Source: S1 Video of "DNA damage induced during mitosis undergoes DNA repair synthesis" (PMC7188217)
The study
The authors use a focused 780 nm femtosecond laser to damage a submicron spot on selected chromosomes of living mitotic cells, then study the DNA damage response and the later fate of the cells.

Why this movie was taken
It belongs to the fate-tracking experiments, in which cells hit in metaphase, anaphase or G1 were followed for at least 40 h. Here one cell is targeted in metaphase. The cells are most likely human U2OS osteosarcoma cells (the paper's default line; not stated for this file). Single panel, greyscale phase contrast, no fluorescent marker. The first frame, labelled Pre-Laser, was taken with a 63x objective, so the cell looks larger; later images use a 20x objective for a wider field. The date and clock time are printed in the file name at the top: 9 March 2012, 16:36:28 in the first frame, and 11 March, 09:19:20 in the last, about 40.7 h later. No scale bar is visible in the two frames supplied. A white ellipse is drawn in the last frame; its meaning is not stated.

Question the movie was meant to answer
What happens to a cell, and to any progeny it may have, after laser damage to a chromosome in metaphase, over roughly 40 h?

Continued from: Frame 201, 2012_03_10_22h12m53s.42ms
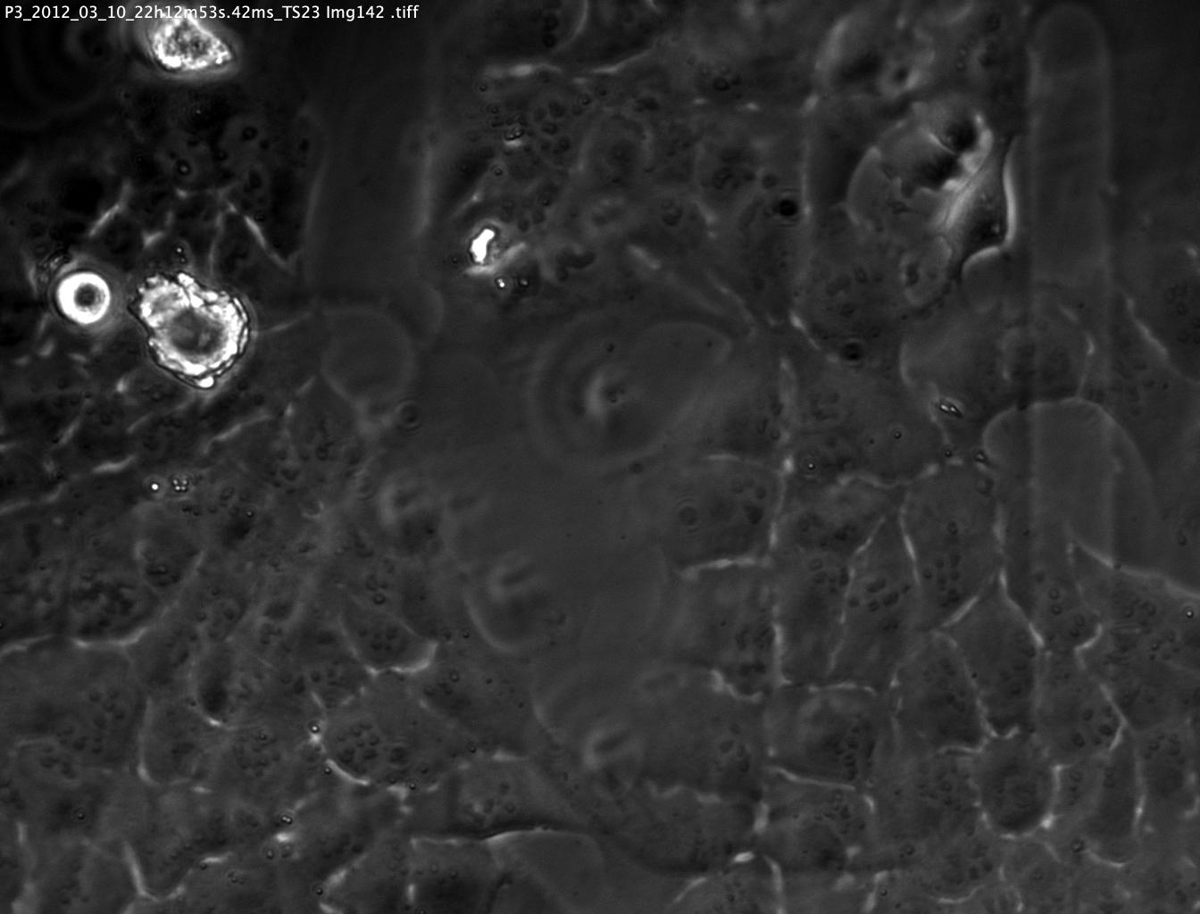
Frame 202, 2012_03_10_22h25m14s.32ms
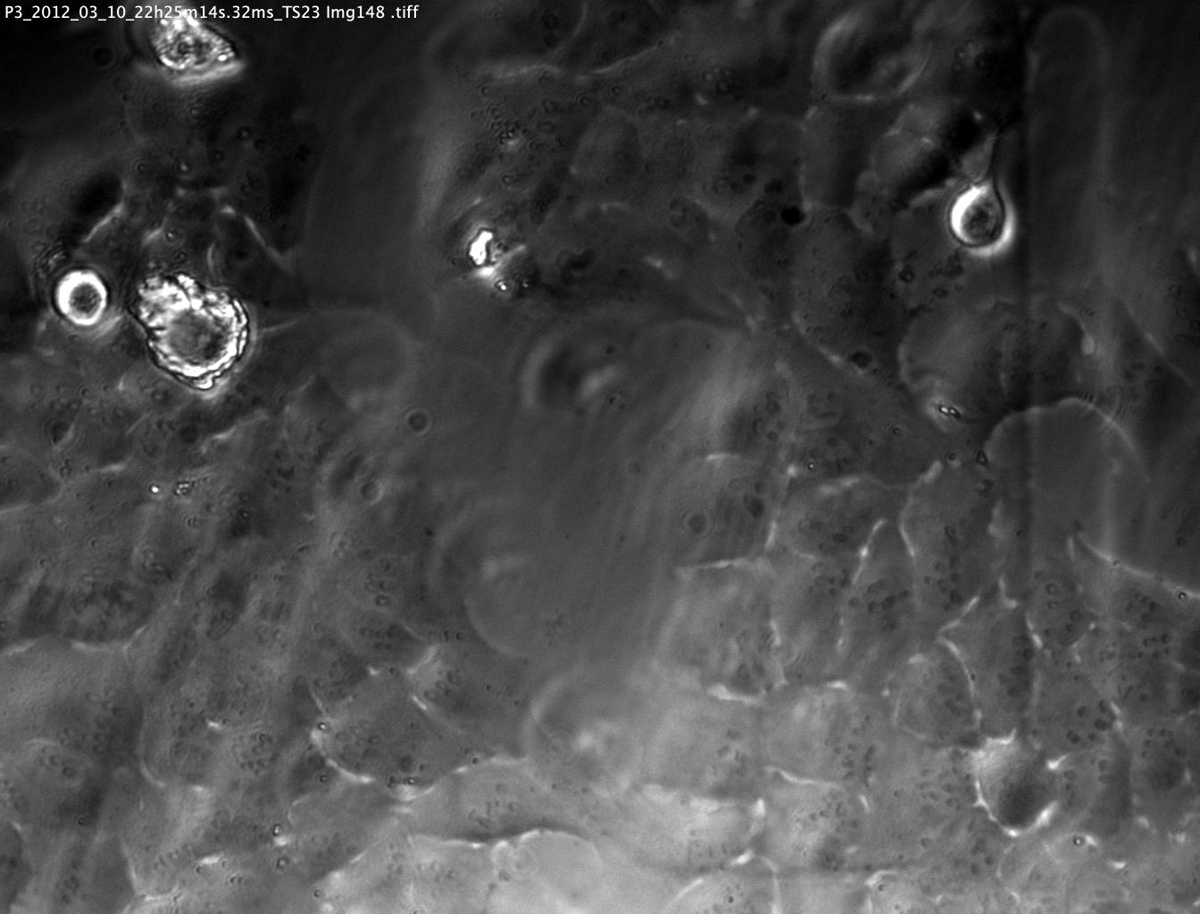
Two unmarked cells are rounding up within about 12 minutes. At the far end of the monolayer, the cell that had begun to taper beneath the two new daughters has drawn into a bright sphere, still tethered toward them by a narrow tail, while the daughters stay low. It was a separate flat cell before they were born, so a mitosis here is not too early: Cdk1 is probably dismantling its adhesions and stiffening its cortex. A cell losing adhesion as it starts to die would look similar; division or lasting blebbing would decide.

Lower in the culture, an oval cell has thickened and pulled inward, leaving pointed attachments to its neighbours, probably early mitotic rounding.

Neither is one of the targeted daughters, which lie flat at the main gap's edge, unmarked in this frame. Most surrounding cells stay flat, with nucleoli visible in many, though uneven illumination weakens contrast. The ragged mass and ring-like sphere persist.

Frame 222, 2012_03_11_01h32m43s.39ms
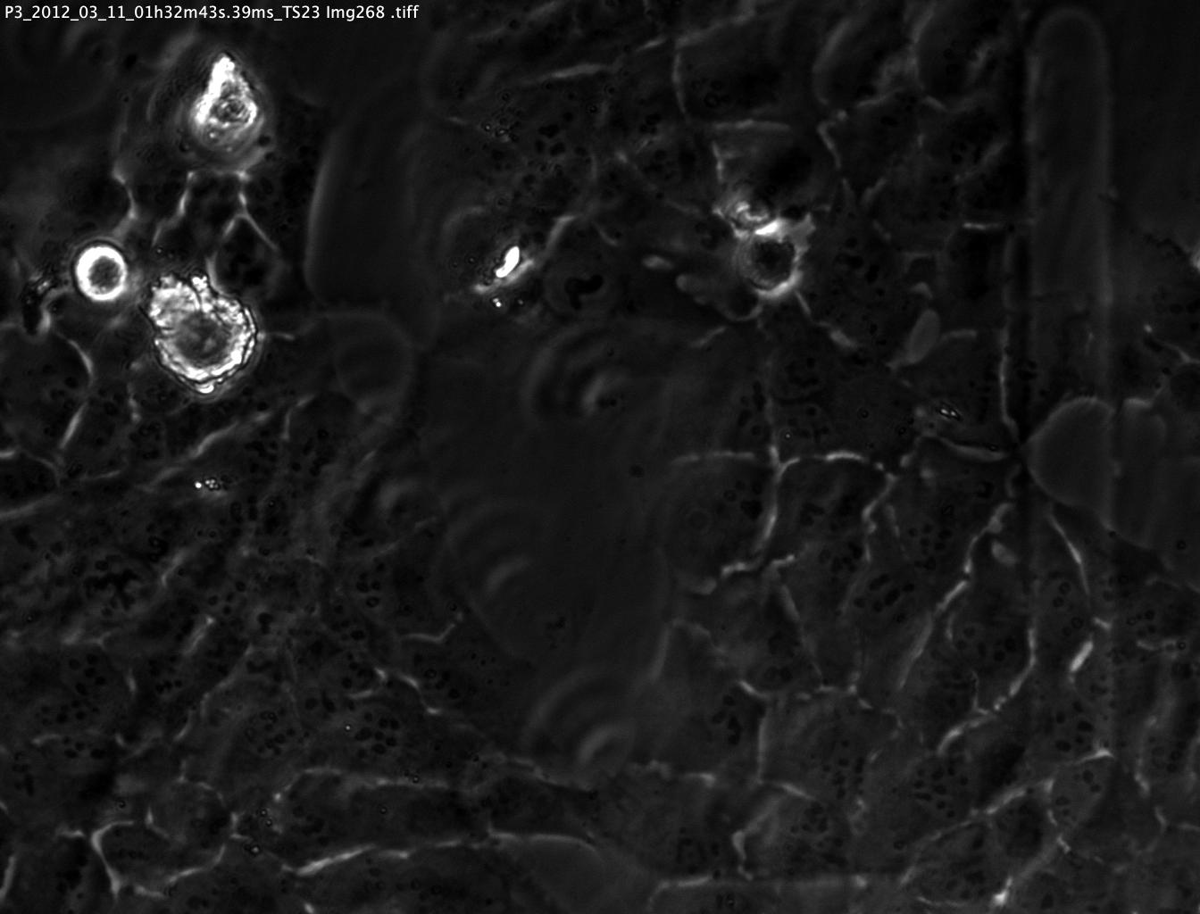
The targeted cell's daughters remain in interphase about 32.5 h after division, while unmarked neighbours keep cycling. By 00:06 the mark narrows from a circle that included part of a third cell to an ellipse around the two flat cells sharing one boundary, the same pair followed from the targeted division. Neither rounds or blebs. Their flanking, untargeted neighbour has not divided in the same time either, so the lag alone does not favour damage-induced arrest over slow cycling; without a cell-cycle marker I cannot tell.

At the main gap's lower edge, a flat cell domes by 23:02, is rounded by 23:14, stays so for about 45 minutes, splits into two bodies between 23:59 and 00:06, and its site is flat by 00:55. So the cell spends most of mitosis held round, probably until its kinetochores are attached, and then furrows within about six minutes. The tailed sphere at the far end splits by 23:14, becomes lobed and respreads, so it was in mitosis. The lower oval cell follows a similar course, lobed by 23:27.

Just beyond the mark, another cell rounds by 00:55, still tethered by fibres, probably entering mitosis.

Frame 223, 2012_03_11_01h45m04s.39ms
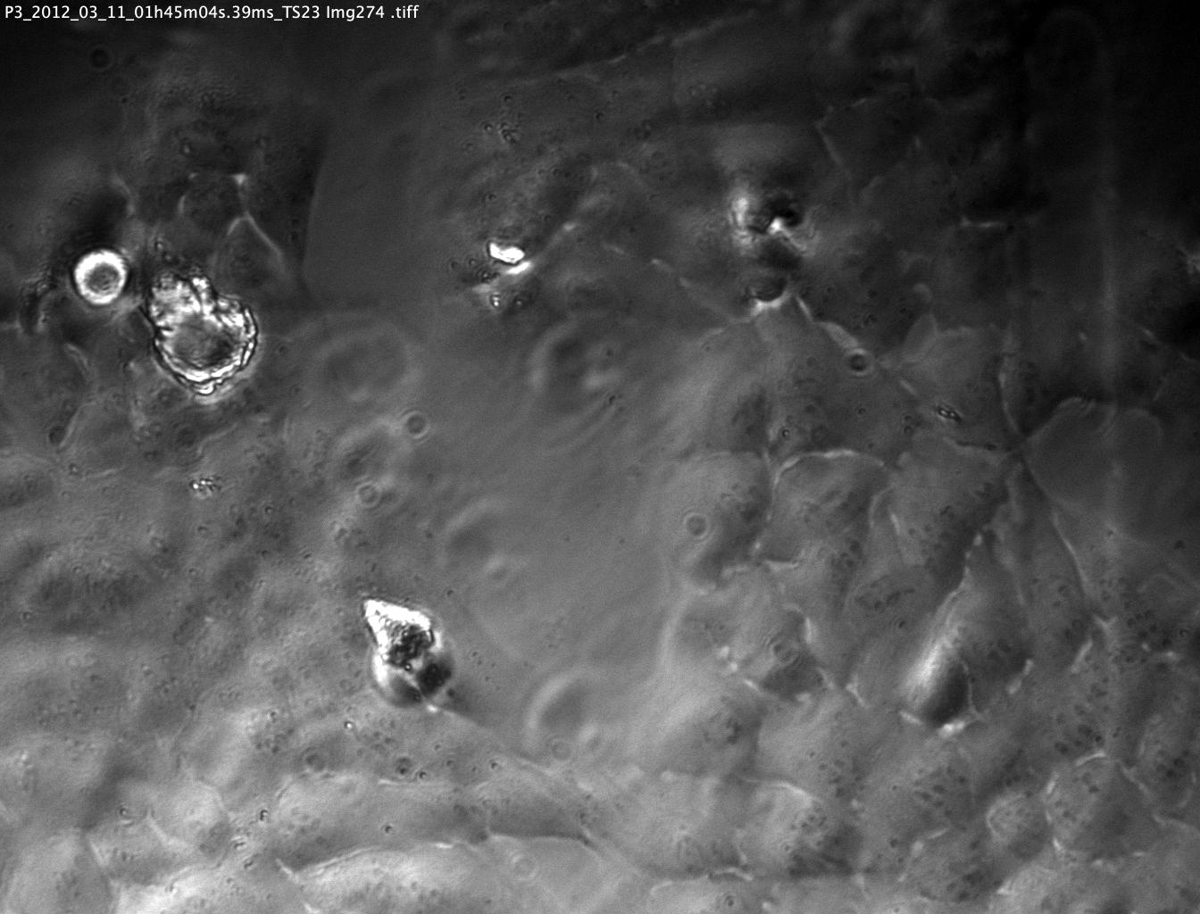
The pointed, granular body now lying over the monolayer beside the main gap is a poorly attached cell that has drifted in. A similar body, with the same granules and a smooth spherical swelling, vanished from near the ragged mass during the same 12 minutes. It also matches the granular body that sat rounded at the gap's far edge for the first day, grew that swelling, and came free on the afternoon of 10 March. The cells at its new site were flat with nucleoli, and no hole opened around it, so in-place rounding is unlikely. More than a day without respreading or dividing points to a dying cell rather than a dislodged mitotic one.

The rounded cell beyond the marked daughters no longer looks like one sphere. Two or more bodies lie along its former axis, so it may have passed anaphase and begun cytokinesis, but relief-like contrast makes this tentative. On the same side of the gap, a flat cell has become a smooth, elongated dome, probably an early mitotic rounding.

The daughters carry no mark here, but both lie flat at the gap edge, still in interphase. Neither the drifting body nor the rounding cell belongs to them.

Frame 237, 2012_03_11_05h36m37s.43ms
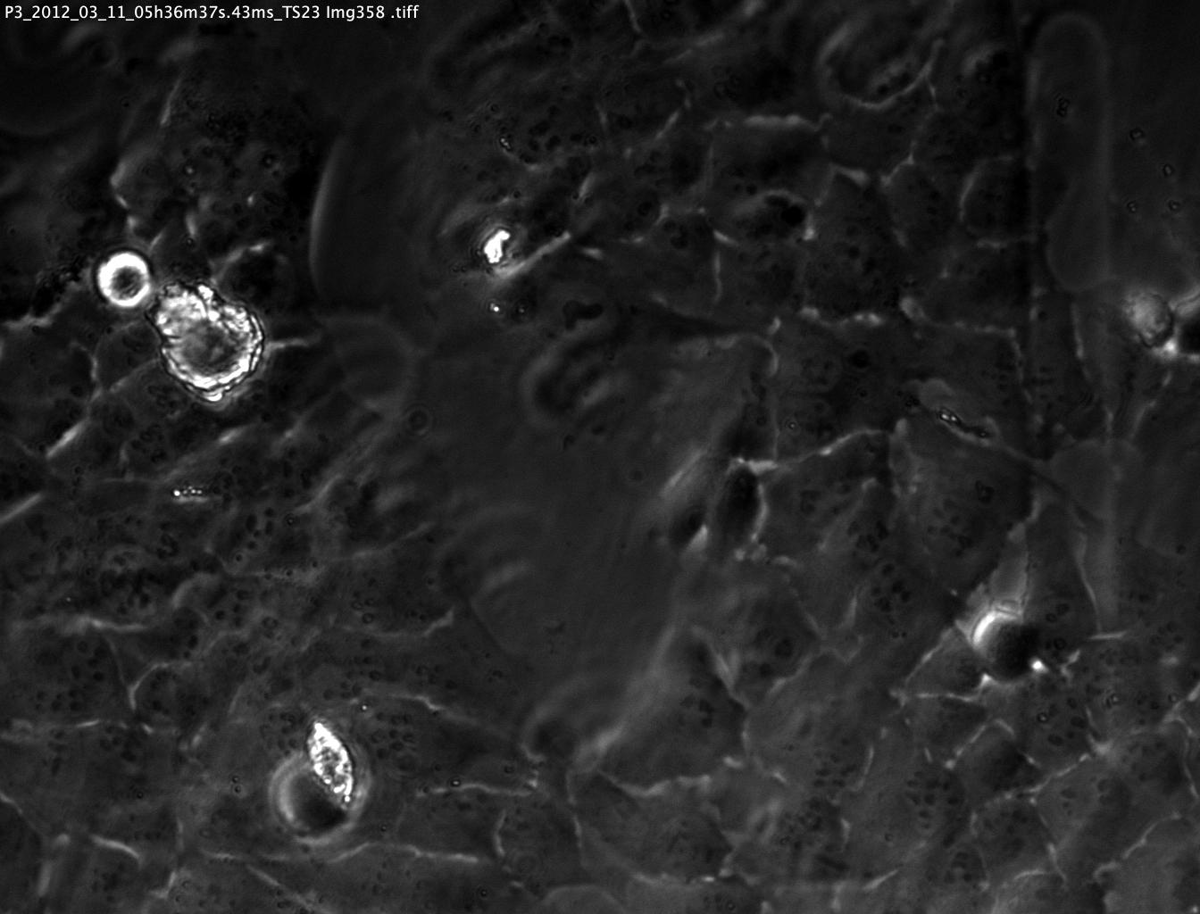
One of the targeted cell's daughters has re-entered mitosis and divided, nearly 35 h after the targeted division. Inside the mark, a flat cell domes by 03:45, is a sphere from 04:10 to 04:34, and splits into two blebbing bodies by 04:47; both are low and elongated by 05:24. The printed clock jumps 71 minutes after 01:57 across one ordinary 12-minute step, and the cells barely change across it. US daylight saving began that night, so I subtract an hour from elapsed times here.

This rules out permanent arrest in this daughter; a repaired-damage delay or slow cycling both fit, and I cannot tell whether it inherited the lesion. Its marked sister stays flat.

Unmarked neighbours also cycle: the cell beyond the mark is flat by 03:08, supporting cytokinesis; the elongated dome is a chain of lobes by 03:33 to 03:45, then flattens; another nearby cell is a sphere by 05:36.

The granular body keeps drifting over intact cells with nucleoli, confirming poor attachment. Its smooth spherical swelling, already there the day before, comes into fuller view as the body turns, without clear growth; it is probably a membrane bleb on a dying cell.

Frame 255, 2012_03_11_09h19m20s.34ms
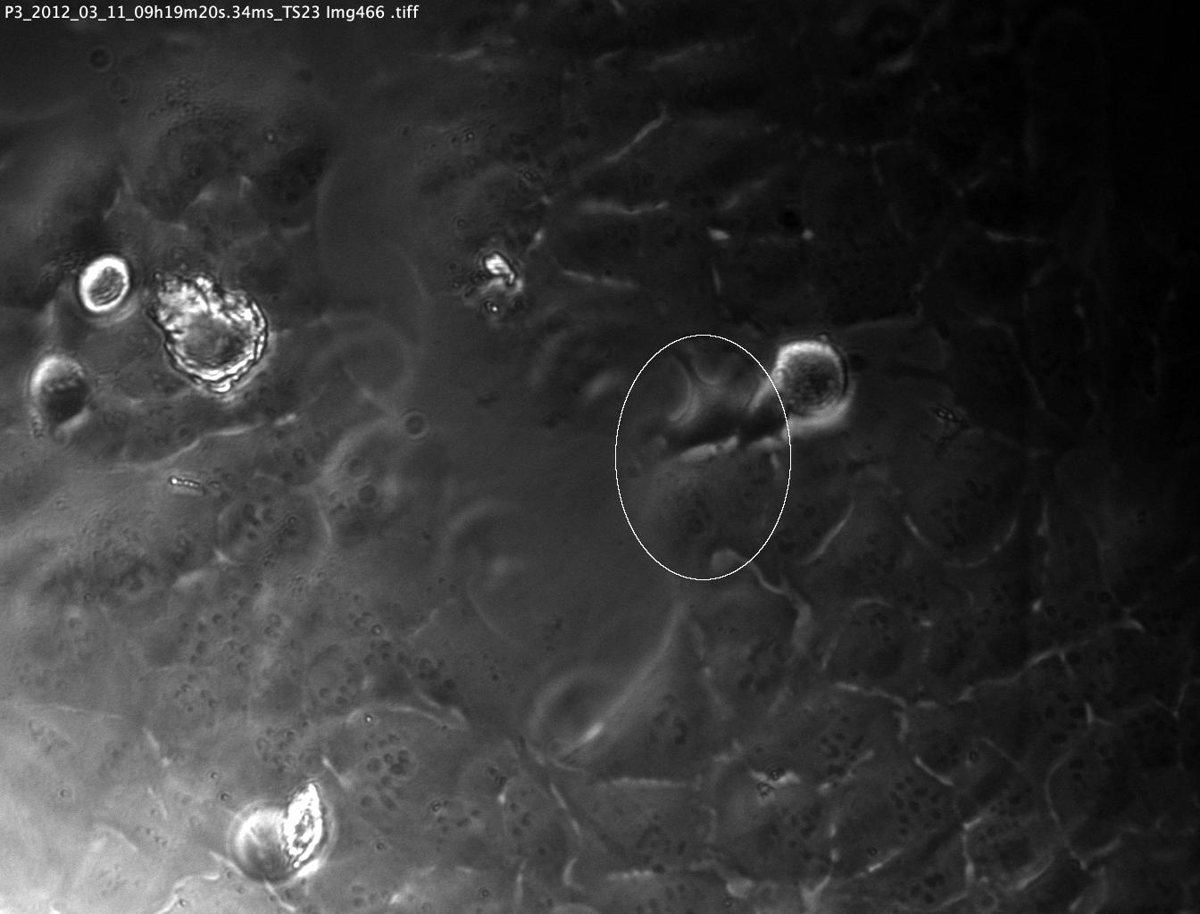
The second of the targeted cell's daughters divides now, just under 39 h after the targeted division and about 4 h after its sister, allowing for the hour the printed clock skipped. It is still flat at 07:52, domes by 08:05, is a rounded body at 08:17 to 08:29, and splits in two by 08:42. By 09:06 to 09:19 its progeny are low and elongated along their boundary with the sister's progeny, consistent with readhesion. The sister's two cells were flattening by 06:13, and nucleoli lie in the flat area inside the mark.

The lineage therefore has four cells, so neither daughter died or arrested permanently. Both interphases lasted well over a day, which fits checkpoint delay and recovery, but slow normal cycling or inheritance of unrepaired damage cannot be excluded without markers.

The bright sphere just outside the mark is the untargeted neighbour that has flanked the daughters since the first wide view without dividing. It is angular and retracting at 08:42 and a sphere by 09:06, probably entering mitosis only after about 39 h. Long interphases here are thus not confined to the targeted lineage, though this cell lay next to the laser target. Another cell rounds beside the ragged mass, which remains inert.

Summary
A mitotic cell couples chromosome segregation to shape: Cdk1 activity rounds it, then checkpoint release and Cdk1 loss allow furrowing and readhesion. The targeted cell was rounded at 16:36 on 9 March, with chromosomes probably in a face-on rosette by 16:40. By 17:00 it had probably divided, and by 17:21 two daughters were flattening. By 23:51 they lay at the gap edge with nucleoli, so their nuclei had re-formed.

The two daughters can be followed side by side from then on. They stayed in interphase through 10 March, with no blebbing or rounding, while untargeted neighbours repeatedly rounded, furrowed and respread. On 11 March one daughter was a sphere by 04:10 and had split by 04:47; the second rounded by 08:17 and split by 08:42, and its progeny were flattening at 09:19. The printed clock skips about an hour after 01:57 that night, probably the US daylight-saving change, so these divisions came about 35 h and just under 39 h after the first, and the movie spans nearer 39.7 h than 40.7 h. Both interphases lasted well over a day, which fits a damage-checkpoint delay, but slow normal cycling is equally possible: an untargeted neighbour beside them did not round up until about 39 h either.

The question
The movie answers in large part. The targeted cell completed mitosis (17:00 and 17:21), its daughters rebuilt nuclei (23:51), and both divided again (04:47 and 08:42 on 11 March), leaving four cells with no death or permanent arrest seen in the lineage. The meaning of the ellipses is unstated, they are absent from many frames, and some circles overlapped a neighbour; but the same two cells can be traced between marks, and the drawn outlines agree with that trace. The movie shows neither the laser hit nor the damage, has no cell-cycle marker, and includes no sham-irradiated cell tracked through a full cycle. It therefore cannot say whether damage lengthened interphase or which daughter inherited it.

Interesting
1. The sisters divided about 4 h apart, whereas two adjacent unmarked cells, possibly sisters, rounded together on 10 March at 20:33. Unequal damage inheritance could cause this; so could ordinary variability. Confidence is low. Tracking MDC1 or 53BP1 foci with FUCCI in targeted and sham lineages would test it.

2. Untargeted cells often blebbed heavily at mitotic exit, then resolved into flat cells (for example, 23:27 on 9 March to 01:18, and 07:16 to 08:42 on 10 March). Blebs may release polar cortical pressure, and in single frames can mimic apoptosis. I am fairly sure of the pattern, less of the mechanism. A myosin reporter with a caspase sensor would separate these.

3. A granular body, rounded at the main gap's far edge from the first wide view, grew smooth spherical blebs by 01:18 on 10 March and one large swelling by 04:10. It apparently came loose that afternoon and drifted over intact cells on 11 March. This could be a dying cell's swelling membrane bleb. Confidence is moderate; annexin V and a membrane-impermeant DNA dye would test it. It has no link to the targeted lineage.

